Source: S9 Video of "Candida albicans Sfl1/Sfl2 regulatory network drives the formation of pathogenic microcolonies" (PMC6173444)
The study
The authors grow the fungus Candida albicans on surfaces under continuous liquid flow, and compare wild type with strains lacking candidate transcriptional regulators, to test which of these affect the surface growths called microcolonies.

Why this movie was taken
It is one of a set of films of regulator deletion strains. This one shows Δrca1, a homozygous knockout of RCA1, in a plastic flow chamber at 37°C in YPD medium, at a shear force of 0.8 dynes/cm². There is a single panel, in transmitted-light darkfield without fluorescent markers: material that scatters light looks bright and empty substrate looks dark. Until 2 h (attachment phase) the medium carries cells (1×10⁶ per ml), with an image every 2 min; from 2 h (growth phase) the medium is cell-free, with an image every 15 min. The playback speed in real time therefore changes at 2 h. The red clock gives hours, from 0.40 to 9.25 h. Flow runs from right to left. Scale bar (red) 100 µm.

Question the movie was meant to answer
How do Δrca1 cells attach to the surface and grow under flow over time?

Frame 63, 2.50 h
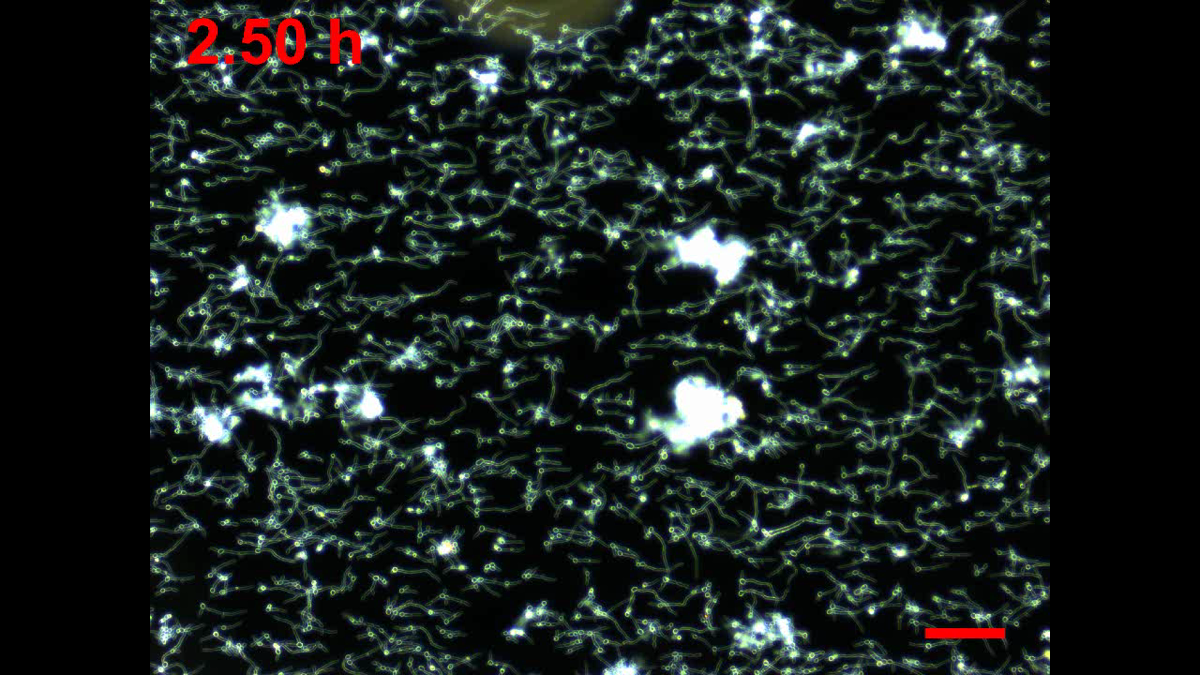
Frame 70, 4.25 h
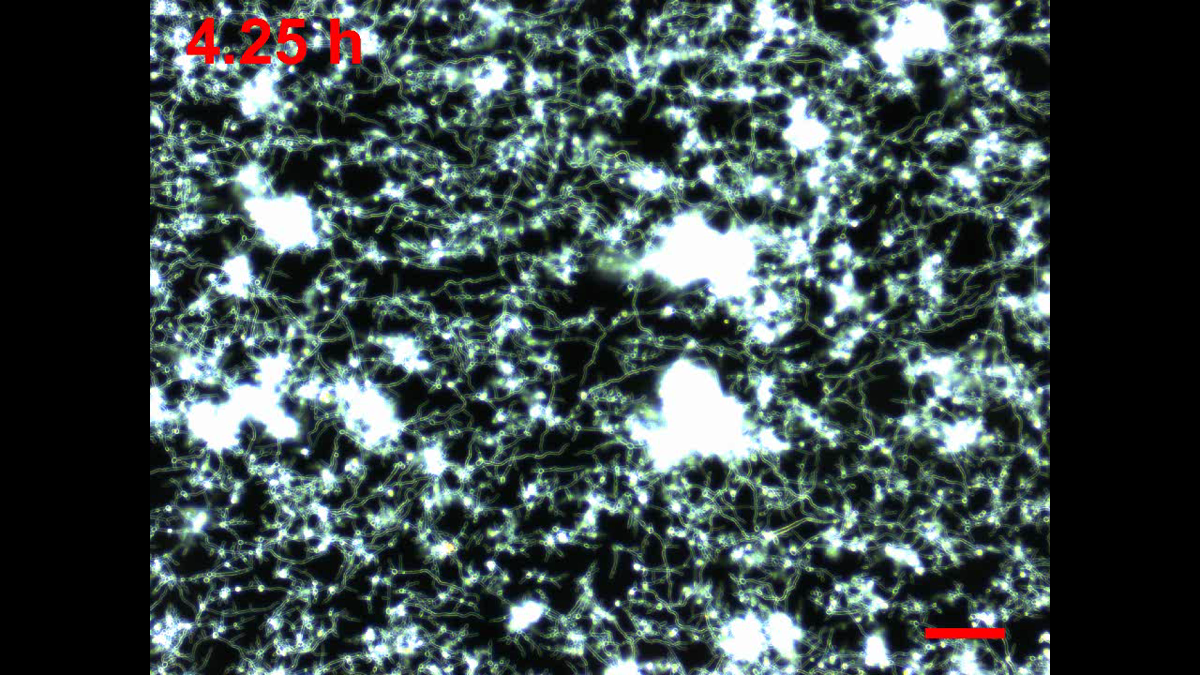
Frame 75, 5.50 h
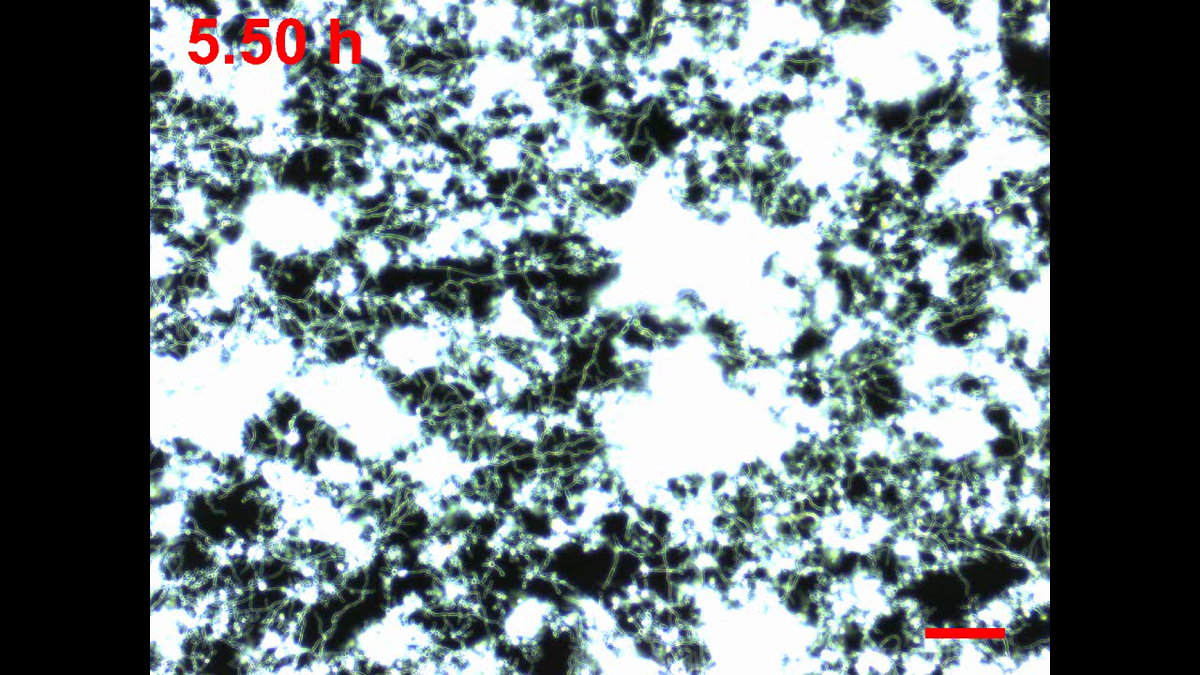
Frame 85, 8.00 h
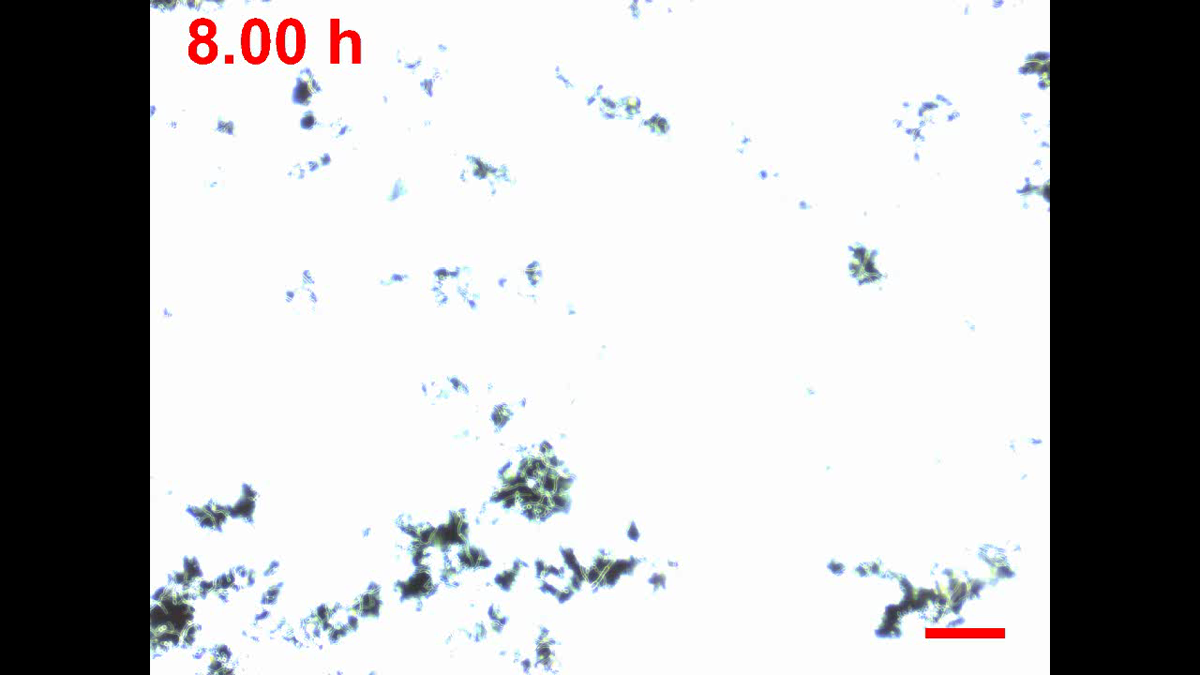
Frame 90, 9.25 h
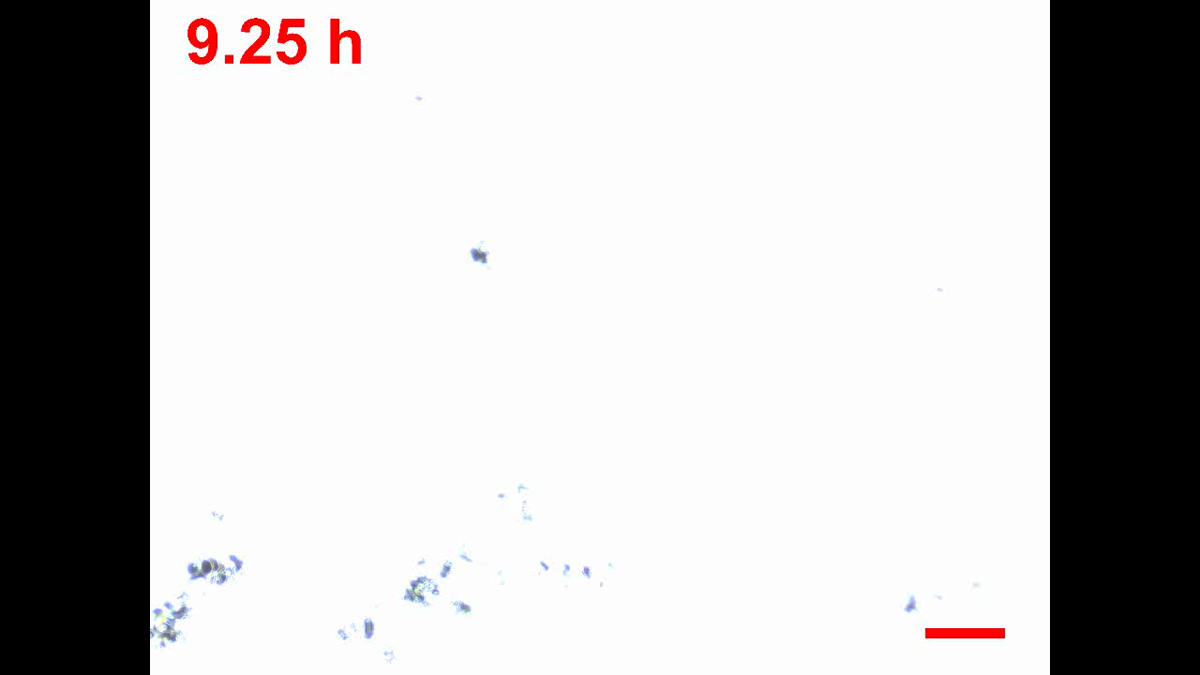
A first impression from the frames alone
Δrca1 reaches near-confluence where the study's wild-type film is almost bare. Seen: resident hyphae form a mesh by 2.50 h, clusters enlarge in place, the central microcolonies fuse, and almost no bare plastic remains at 9.25 h. From the notes: the wild-type film reaches similar cover at 0.40 h but keeps only about 4% at 9.25 h, so the gap opens after attachment. Inference: losing Rca1 goes with better retention, longer hyphae or both, so Rca1 may directly or indirectly restrain surface persistence. Caveats: one field per strain, and Δtye7 and Δmcm1 also approach confluence, so this may be a shared property of the mutant background or of variable wild-type shedding.

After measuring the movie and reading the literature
Mutant yeast fills the surface wild type loses
In the one film of each strain, a Candida strain lacking the regulator Rca1 grows into a dense mat under flow while the wild type is mostly lost from the surface, as the paper already reports; the films add that the mutant starts denser, makes filaments sooner and shows none of the sudden losses seen in the wild type, but not that losing Rca1 is the cause.

The tests that would tie this to Rca1, namely replicate chambers, a restored strain and biomass with effluent counts, cannot be run from these films. All numbers compare one Δrca1 film with one wild-type film.

The contrast itself is real. Δrca1 goes from 24% cover at 2.50 h to 84% at 5.50 h, while wild type falls from 12% to 5% and then to about 4% at 9.25 h. Δrca1 pixels hit the camera ceiling increasingly (35% at 5.50 h, 99% at 9.25 h), so the final 'no bare plastic' is partly white-out.

The first reader's timing is wrong. Cover is similar at 0.40 h only because wild-type objects are larger; Δrca1 already has nearly twice as many, and by 2 h twice the cover. Tracked objects lengthen twice as fast in Δrca1 (219 of 375 usable against 128 of 144) and gain area faster (1.81-fold against 1.54-fold). Close views show long germ tubes in Δrca1 and short budding or pseudohyphal clusters in wild type.

After 2 h, 10 of 29 wild-type steps show low persistence, against 0 of 29 in Δrca1. Overlays of four show fixed cells among vanished and moved ones. Chance overlap is high in the dense Δrca1 field (0.49 rising to 0.92), so this comparison is strongest early: 3 of 8 against 0 of 8 steps at 2-4 h. Cover growth then is similar, 0.46/h against 0.49/h in five quiet wild-type steps, but those were selected for lack of loss. A growth contribution is not excluded.

Better retention by early hyphae is an inference. Δtye7 and Δmcm1 fit it. Δrob1 does not: it made hyphae early, yet had 6 of 29 low steps. A shared background is an incomplete explanation, because the filling strains come from different collections and Δrob1, listed under the same reference as Δrca1, does not fill. A disturbed wild-type chamber remains possible, though the paper calls wild-type detachment consistent.

The paper states the result: these three mutants have high adhesion and form fast-growing dense microcolonies under flow, with Fig 5 placing sparse wild type beside dense Δrca1. In static culture Δrca1 has the lowest density plotted. The same group later showed that other hyperfilamentous mutants gain biomass by detaching less. Earlier work found rca1Δ slow-growing and poorly responsive to serum, in other conditions.

Conclusion: already in the source paper. What is left is a small qualification about timing and retention in one film.

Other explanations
1. Shared background or unsuitable control rather than RCA1. For: Δtye7 and Δmcm1 match Δrca1 closely; WT is listed as CAI4 and SN250 and the film caption does not say which. Against: the strains come from different collections (TF058-X, SN819, CJN1007), and Δrob1, under the same reference as Δrca1, does not fill. About 35% that this explains much of the gap; untested.
2. WT chamber disturbed by flow pulses or bubbles. For: 10 of 29 WT steps carry the loss and quiet steps lie between. Against: the text says WT detachment was consistently observed; in one event a bubble-like body entered the Δrca1 field edge at 2.50 h without a drop. About 30% as contributor; needs WT replicates.
3. Faster growth. For: tracked area 1.81-fold vs 1.54-fold and elongation 15.3 vs 7.7 µm/h before 2 h. Against: similar cover growth at 2-4 h in selected steps, and a published rca1Δ with a 77% longer generation time in YPD. Biomass and thickness unmeasured. About 25% as contributor, 10% as main cause.
4. Higher seeding alone. For: 2.2-fold more objects at 1 h. Against: Δmcm1 has 365 vs 278/mm² at 1 h and 299 vs 330 at 2 h, yet fills; sparse Δsfl1 fills late. About 10% as sole cause.
5. Saturation artefact. Inflates late cover; cannot make the gap at 2-5 h. Under 5% as sole cause.

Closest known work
Nearest, opened: PMC6173444 (source). Same result in words and Fig 5. Left as new: only the timing (gap present before 2 h) and the stepwise persistence, from one film per strain.
PMC6707306 (opened, passages): same kind of flow system, Δhog1 and Δsfl1 at 23 °C; hyperfilamentous strains gained nearly 10-fold late growth through less detachment. Same proposed mechanism; Rca1 did not appear in the passages returned.
PMC5715965 (opened, passages): Δhog1 forms more biomass through lower normalized detachment despite slower attachment; Δrca1 here attaches more densely.
PMC3257301 (opened, passages): rca1Δ has a 77% longer generation time in YPD, weaker serum-induced germ tubes and unchanged morphology in YPD. The filmed strain makes long hyphae in YPD under flow; strain and conditions differ.
PMC10865862 (opened, passages): Rca1 in CO2 sensing and beta-glucan masking; no flow growth in what I read.
PMC8807691 (abstract only, not opened): tye7 hyperfilamentous under hypoxia.

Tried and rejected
Stage movement as the cause of WT drops: rejected for the 5 low steps searched, untested for the other 5. Gap opening only after attachment: rejected by counts and elongation. My first wording, 'equal area growth', was too broad: it holds only for 2-4 h in selected WT steps (5 of 8), and tracked area before 2 h favours Δrca1. Saturation as the whole effect: rejected before 5 h. Early hyphae as sufficient for retention: rejected by Δrob1. A search for a further Rca1 characterisation paper did not find one.

